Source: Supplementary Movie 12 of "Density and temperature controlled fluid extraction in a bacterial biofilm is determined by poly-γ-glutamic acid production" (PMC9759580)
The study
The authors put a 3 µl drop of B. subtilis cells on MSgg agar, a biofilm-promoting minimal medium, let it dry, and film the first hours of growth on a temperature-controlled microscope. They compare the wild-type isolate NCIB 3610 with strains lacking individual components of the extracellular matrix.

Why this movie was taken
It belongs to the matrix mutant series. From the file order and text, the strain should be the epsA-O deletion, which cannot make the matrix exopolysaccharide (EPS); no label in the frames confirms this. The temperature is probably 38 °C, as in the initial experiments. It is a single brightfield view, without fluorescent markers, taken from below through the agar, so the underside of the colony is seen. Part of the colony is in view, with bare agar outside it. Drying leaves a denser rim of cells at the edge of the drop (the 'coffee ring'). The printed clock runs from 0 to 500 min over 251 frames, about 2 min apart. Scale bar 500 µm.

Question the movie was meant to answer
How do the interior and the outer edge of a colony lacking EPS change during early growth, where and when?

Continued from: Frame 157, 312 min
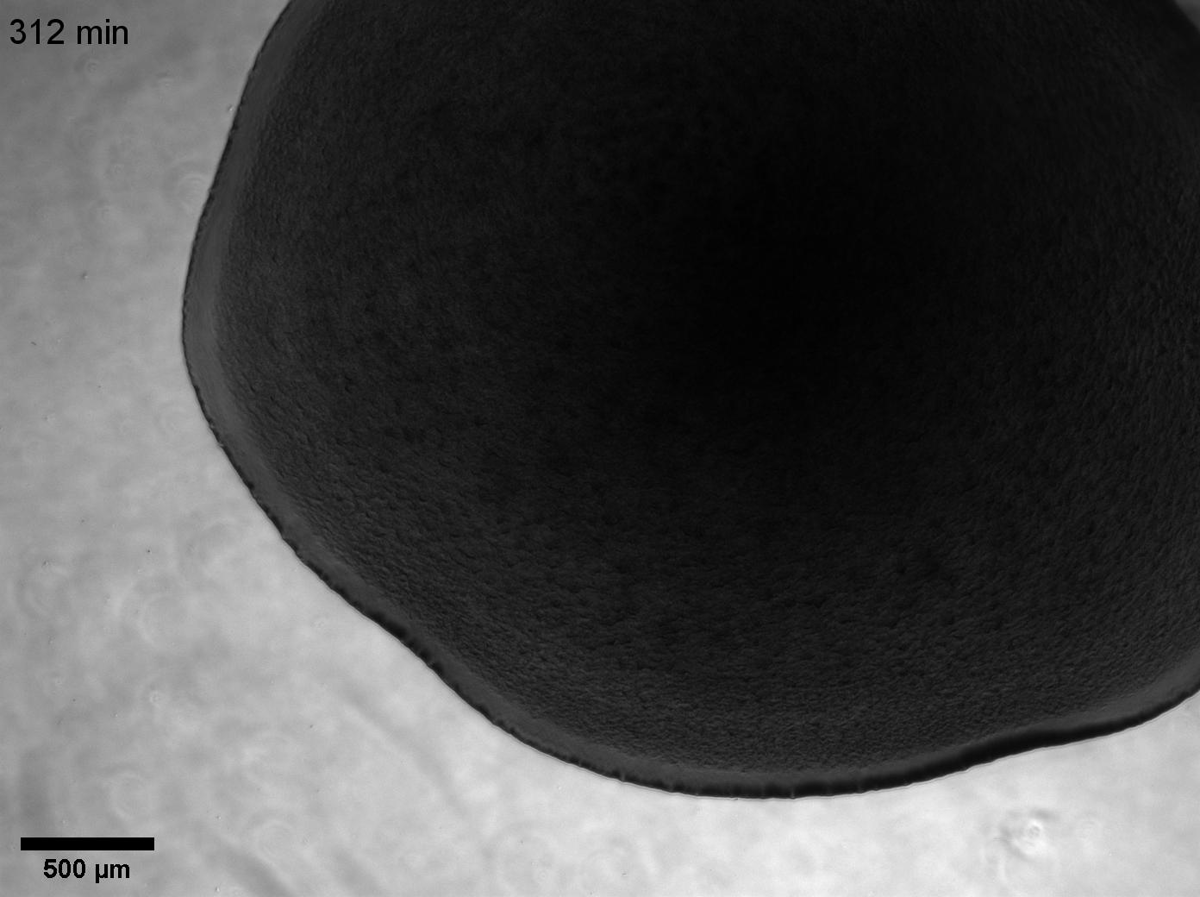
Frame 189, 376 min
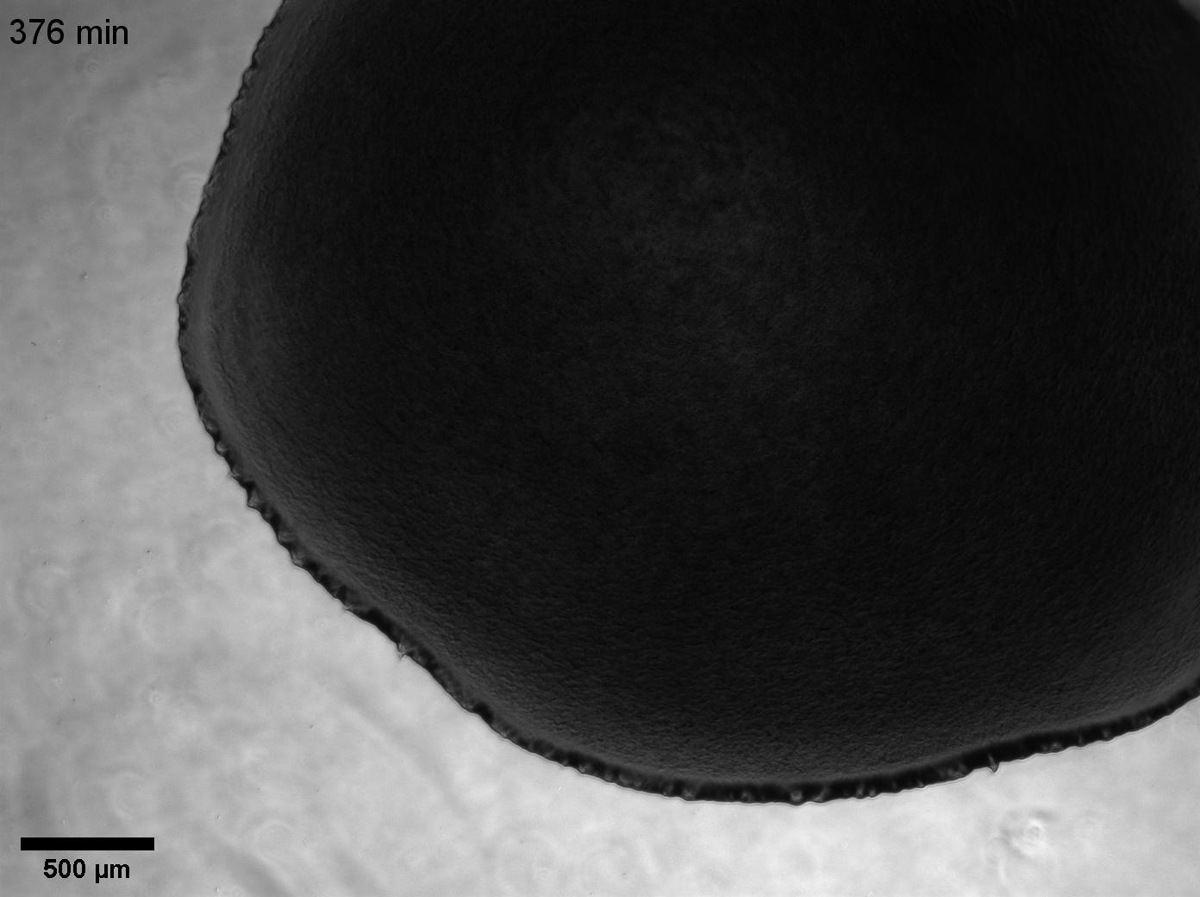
The closed mound keeps churning and is probably levelling, while its pinned edge begins to give way at many small points. Throughout this interval the grain inside the rim is replaced from one frame to the next, so the cells stay in a stirred, fluid mass; the rim itself holds still. The dark centre left by the inward flow fades by about 334 min, and from about 330 min a faint, mottled paler patch grows near it, offset toward one flank, while the surrounding zone darkens. Pooled cells and liquid have probably mixed back outward as division adds biomass all around, so the central pile noted at 312 min was short-lived. A flatter top bending less light aside could also brighten the middle. The grain also becomes finer.

At the rim, cells push out small, lens-like buds, sparse at about 344-354 min, first along the lower edge and around the former notch, and nearly continuous by 376 min. The edge as a whole gains only about 15-25 µm. Growth and swelling probably overcome contact-line pinning locally, perhaps aided by surfactin. If EPS is absent, this budding does not require it.

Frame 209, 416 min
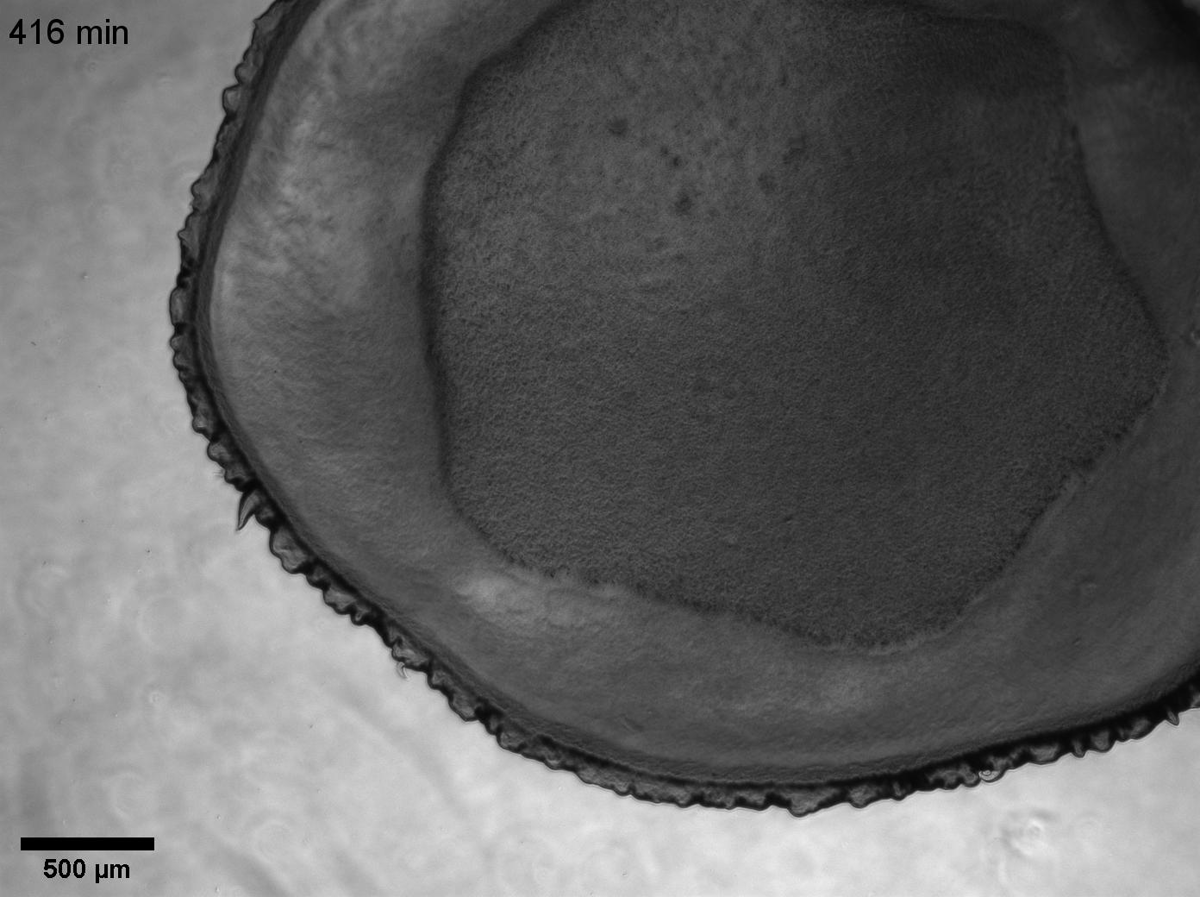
The churning mound begins to stop: cells in an outer zone become still as it turns translucent and smooth, while a darker, grainy core keeps mixing. The change shows by about 380 min as two separate patches on opposite flanks, a few hundred micrometres inside the rim. They spread along the periphery, join by about 402 min and move inward at roughly 10-20 µm/min, leaving a paler belt 600-900 µm wide by 416 min. Where the boundary passes, the texture goes within about 10 min from being replaced every frame to holding its pattern, so brightening and arrest go together. Growth alone should make cells more opaque. Liquid may be draining and stranding cells in a thinner layer, which would fit the dark step at the boundary; alternatively, swimming cells may lose power and settle or align into a less scattering mat. The movie shows the arrest but not its cause. The core also brightens gradually from about 390 min while bare agar does not and while it is still churning, exposing several dark spots, probably cell clusters.

At the rim, buds enlarge into scalloped lobes and a few spikes. The edge advances about 20-40 µm on average, with single spikes reaching farther, so it is escaping its pinning, but slowly.

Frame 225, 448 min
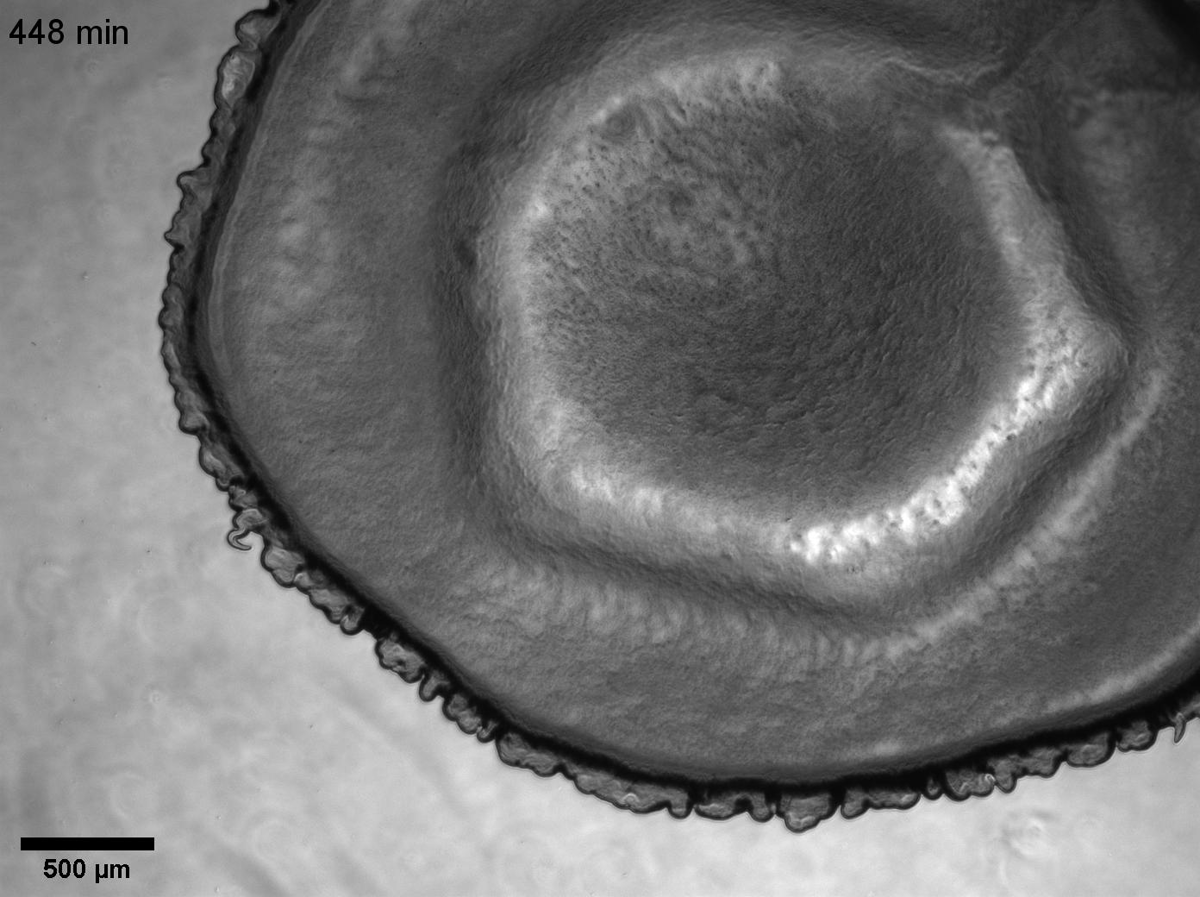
The core now stops churning too, so the whole colony has become a still layer. Its texture is still mostly replaced every 2 min at 416 min, holds partly by 428 min and holds well from about 438-440 min. The sharp boundary of the translucent zone slows to 100-200 µm over 32 min on its visible flanks, then dissolves. From 426 min a bright belt grows in its place, first at its corners, then around most of the core. It widens inward to 200-350 µm, flanked outside by a dark trough and a fainter bright band. Such paired bands fit a sloping shoulder refracting light, so a thickness step probably remains where the boundary stalled. Inside it, cells form coarser, partly circumferential ripples that keep their pattern. The mass has probably lost liquid, or its cells have stopped swimming, though growth-driven compression could also wrinkle it.

Most of the outer zone goes on brightening slowly while bare agar does not change, and only parts of one flank dim slightly, so the thinning or repacking there is largely complete and not reversed.

At the rim, lobes broaden, separated by dark clefts, and advance about 30-60 µm. One spike curls into a hook, perhaps a bundle of cell chains buckling as it elongates.

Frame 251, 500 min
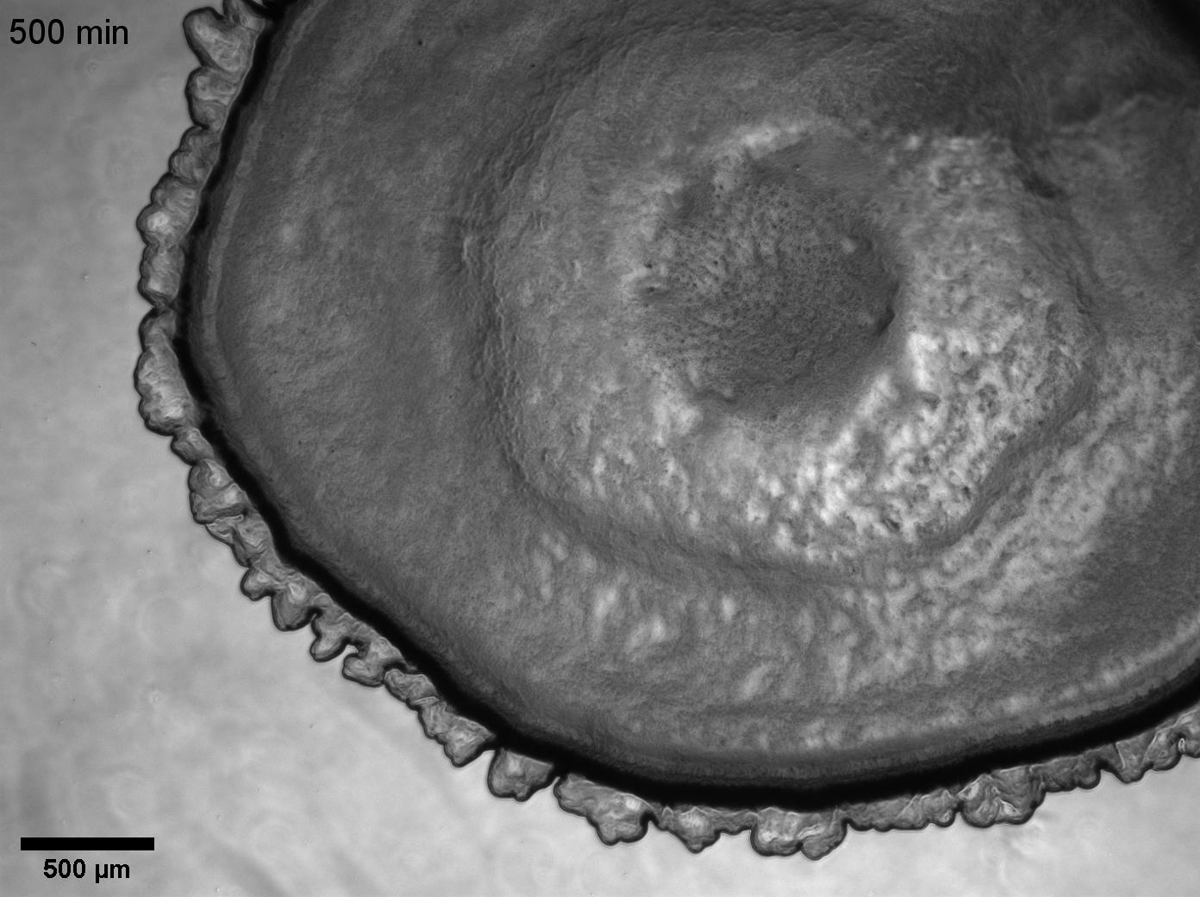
A second, slower clearing now eats into a core that has already stopped churning. The dark core shrinks from about 1.9 to 0.95 mm across, its boundary moving inward at roughly 8-9 µm/min, while the belt's outer shoulder barely moves. The core's texture holds between frames on both sides of this boundary, unlike the earlier translucent front, which separated churning from still cells. Small bumps and a round dark spot stay in place as the boundary approaches or passes, so cells are probably being thinned or reorganized locally rather than pulled inward. Liquid draining into the agar would fit; cell death or changed cell packing are alternatives. Behind the boundary, cells form a mottled layer of bright patches and dark spots, probably uneven thickness with residual clusters. The core's ripples give way to specks, weakening the wrinkling idea.

At the rim, lobes merge into larger creased fronds and advance about 90-120 µm, roughly 2 µm/min, while the mound's steep flank follows by only about 10-25 µm where it can be followed. Thin outgrowths therefore lead the thick mass. If EPS is absent, its loss does not prevent this slow, uneven expansion.

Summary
*Bacillus subtilis* cells grow on MSgg agar from a dried drop whose coffee ring concentrates founders at the edge. By about 74 min the interior cells fill a patchy deposit into a nearly smooth layer, then roughen into new relief by 128 min, probably through division and stacking. The ring thickens slowly, then swells from about 160 min into a steep, rounded ridge 330-420 µm wide by 192 min, probably a wet cell mass drawing water from the agar. It then spreads inward at 11-20 µm/min over a lawn that stays in place, while its outer edge is nearly pinned. Radial streaks form behind the front from about 220 min, and the mass closes over the middle by about 290 min. By 300 min the whole mound inside the rim is churning, its texture replaced every 2 min, probably by collective swimming. Its rim buds from about 344 min. From about 380 min the churning stops from the periphery inward as the colony turns translucent; the core is still by about 440 min. A second clearing then shrinks the dark core to about 0.95 mm at 500 min, while rim buds merge into creased fronds.

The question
Partly. The movie shows where and when one colony changes, but the strain is unconfirmed, no wild type is labelled, and cell thickness and water are unmeasured. The interior fills and roughens (0-192 min), is overrun by the wet rim (192-290 min), churns as a dark mound (300-380 min), then becomes still (380-440 min) and clears (to 500 min). The outer edge advances only about 100 µm by 192 min, nearly stalls until 344 min, then buds; its total gain is roughly 290-340 µm, about half of it after 376 min. In three companion colonies of unlabelled strain, the sampled interior texture persists between frames, so lasting churning is not a general feature of these films. If this is the epsA-O mutant, EPS is dispensable for swelling, inward flow and slow expansion; in another study an epsH mutant expanded at 0.74 µm/min against 4.25 in the wild type (PMC9486643). The deletion would also remove EpsE, the flagellar clutch (PMC3000366), so prolonged motion need not come from missing EPS alone.

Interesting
1. Cells form radial streaks behind the closing front (220-302 min). Their segments stay nearly in place while the front moves on, and churning erases their outer ends before closure. Surfactant-driven fingering or bioconvection in newly deepened liquid could both do this; undecided. Test surfactin-deficient (srfAA) and non-motile (hag) strains, and track sparse fluorescent cells and beads.

2. The mound turns translucent where its cells stop moving, starting from two peripheral patches by about 380 min and sweeping inward. Arrest and clearing going together there is certain; the cause is not. Liquid may drain and strand the cells, or swimming may fail through loss of oxygen or nutrients. Combine high-speed imaging with height profiling and agar of different water content, and compare hag, epsA-O and clutch-only epsE mutants.

3. The core clears a second time at 448-500 min, after it has stopped churning, so this step cannot simply be the arrest. Local thinning, cell death or altered packing could explain it; low confidence in any one. Add a dead-cell stain and confocal sections across the moving boundary.

